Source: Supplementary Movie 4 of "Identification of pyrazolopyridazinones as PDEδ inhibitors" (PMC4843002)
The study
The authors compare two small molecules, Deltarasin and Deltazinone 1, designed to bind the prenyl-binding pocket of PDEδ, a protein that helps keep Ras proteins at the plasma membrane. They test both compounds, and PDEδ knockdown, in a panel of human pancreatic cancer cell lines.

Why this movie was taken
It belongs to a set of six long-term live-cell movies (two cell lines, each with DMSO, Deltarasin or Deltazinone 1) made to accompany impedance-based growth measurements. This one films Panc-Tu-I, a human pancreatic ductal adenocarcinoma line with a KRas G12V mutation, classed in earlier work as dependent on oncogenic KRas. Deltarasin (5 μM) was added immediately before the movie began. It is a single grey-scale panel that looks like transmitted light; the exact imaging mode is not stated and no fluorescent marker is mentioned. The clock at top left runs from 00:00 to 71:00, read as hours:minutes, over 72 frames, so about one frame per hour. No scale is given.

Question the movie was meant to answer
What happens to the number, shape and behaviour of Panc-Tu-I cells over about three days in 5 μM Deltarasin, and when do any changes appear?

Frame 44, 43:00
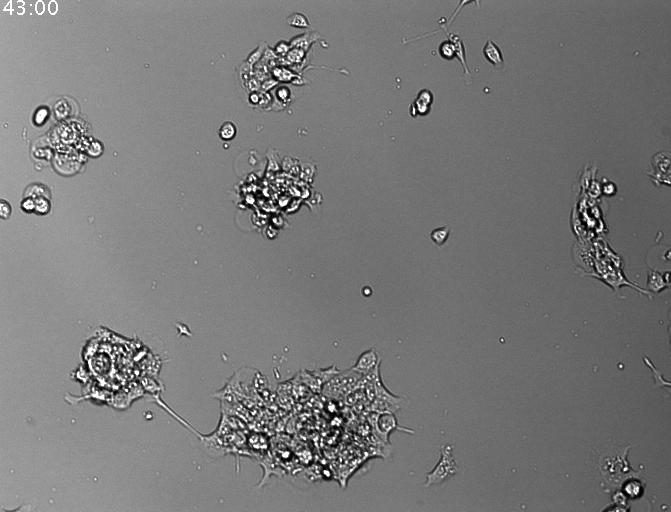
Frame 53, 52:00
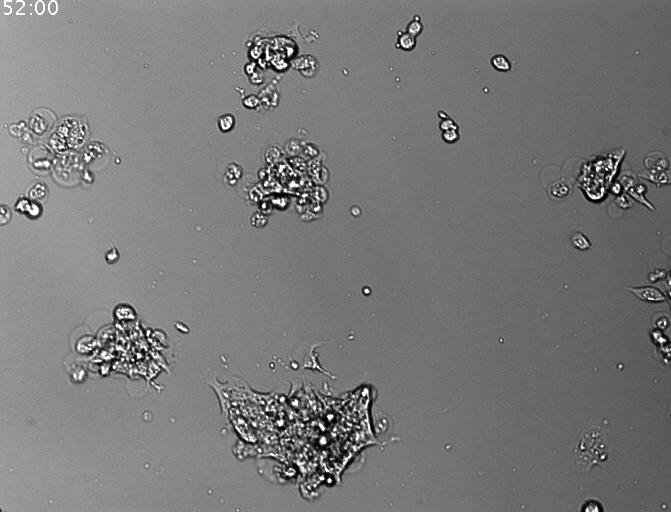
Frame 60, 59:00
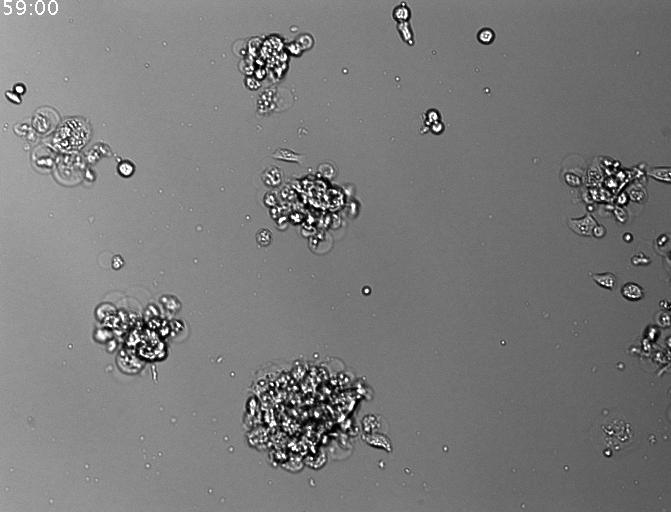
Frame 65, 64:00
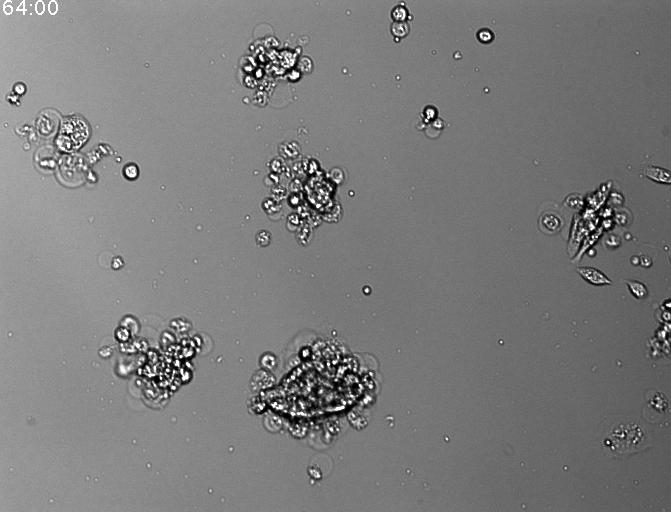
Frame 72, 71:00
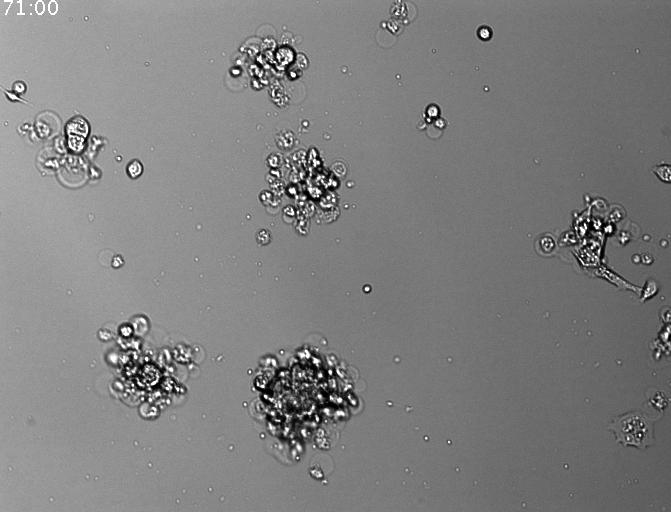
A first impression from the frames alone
A granular, seemingly dead body regains a sharp edge and becomes a smooth two-part oval. Seen: the island's swollen bodies barely change through 54-66 h. One granular body then becomes refractile and smooth-edged by 68:00 and looks bilobed at 71:00. Known: membrane-failed cells do not normally regain refractility. Inference: a viable cell may have been hidden within or under the dead ones and re-rounded, perhaps entering a late division. Escape of an internalised cell from a dying host is another possibility, and a focus shift or overlap of two bodies is a plain alternative. If real, the ghost-like look does not reliably score death in this assay.

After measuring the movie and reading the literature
"Revived" dead cell had never stopped moving
In one movie, one grainy body among dead drug-treated pancreatic cancer cells seemed to come back to life, but its contents had been changing for hours while three dead neighbours stayed nearly still, so it was probably a flattened living cell or pair of cells that slowly rounded up.

What cannot be tested comes first: this movie has no death dye, nuclear marker or z-stack and ends at 71 h, so neither life nor death of the body is proved. The finding is one body in one movie.

In stills, a grainy body in the small left island of Deltarasin-treated Panc-Tu-I cells is pale at 60 h, sharp-edged by 68 h and two-lobed at 71 h. That optical change is real. With drift removed by following a neighbouring ghost, its rim deepens from 17-26 grey levels (frames 52-63) to 37-58 (65-68) and 99-117 (69-72). Two adjacent ghost rims stay at 14-30 through frame 70, so a general focus shift does not explain it (pictures).

The premise that the body was inert beforehand fails. Across frames 52-64 its texture correlates at 0.59 from hour to hour, against 0.84-0.93 in three of three touching ghosts, and at 0.25 against 0.78-0.90 over four hours. This does not make a clean viability test. Mostly living fields score lower, 0.22-0.36, so the body is intermediate. Single values overlap: an isolated ghost fell to 0.66, a core presumed live rose to 0.77, and ghosts pushed by neighbours fell to 0.25.

The simplest account, at about 0.75, is a flattened living cell or two apposed cells that slowly contracted. By eye it comes from a compact cluster that flattened at frames 44-50, though single cells could not be tracked. The main rival is a dying body with passively moving granules; the contraction of its whole outline speaks against that. Division is unlikely because the edge rose over several hours, no plate was seen and two compartments were present many hours before. Escape from a host cell is possible, since a round body lies in a halo at frames 42-46, but no empty shell remains. Reversal of death has no support.

Related behaviour is ordinary. Other islands in this movie hold moving cells beside static ghosts, and one island in movie 6 contracts with darkening edges. None of four other movies viewed showed a ghost regaining an edge, from sampled frames only.

The paper cites the movies only as evidence of cell death; Fig. 3 gives impedance curves without cell images. That survivors are misread as dead is a published caution. What is left is a small example: one pale, grainy body should not have been scored dead from a still image.

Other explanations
Dead or dying swollen body whose granules jiggle passively, or are pushed by a hidden living neighbour: about 0.10. For: intermediate correlation. Against: turnover across the body window and later contraction of the whole outline. 
Late mitosis/cytokinesis: about 0.05. For: waist and transverse line at 71:00. Against: slow edge rise, no plate seen at 1 h sampling, and two compartments already present by f44-53. 
Escape of an internalised cell: about 0.04. For: a round body in a halo at f42-46. Against: no empty outer shell left; the entire outline contracts. 
Focus shift or overlap of dead bodies as main cause: about 0.04. Against: stable ghost rims to f70; overlap may still shape f71-72. 
Reversal of true death: about 0.02. Nothing shows the body was ever dead.

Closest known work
Nearest opened: PMC7073004 (passages), a review arguing that cancer cells surviving treatment are often misread as dead in viability assays. Same caution; what is left as new is only one example of the pale granular look in Deltarasin-treated Panc-Tu-I. 
PMC5833846 (opened, passages): Deltarasin on A549, rounding and detachment, apoptotic and necrotic cells measured at 24 h; no tracking in the passages read. 
PMC6170572 (opened, passages): anastasis after removal of the inducer; here no washout is described and no prior death shown. 
PMC7563411 (opened, passages): inner cells of entosis may survive, divide or escape; possible here but not shown. 
PMC4888651 (opened, passages): label-free OCT tracking of viability; the passages returned gave no motion criterion. 
PMC10505213 (not opened, abstract only): intensity variance and correlation decay by dynamic OCT in drug-treated spheroids; same idea as the texture measure, other optics.

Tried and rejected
Rim measurement in a check used a poor registration (correlation down to 0.28) and is not used; redone in a check. Its texture correlations are kept because each window was aligned separately. Global phase correlation in a check was erratic and not used. The contrast table in a check has overlapping windows and is not used. A claim that the body sits on the living side of the scale was dropped: it is intermediate. A claim that motion separates live bodies from ghosts in general was dropped: single-pair values overlap. No metaphase plate was found by eye.

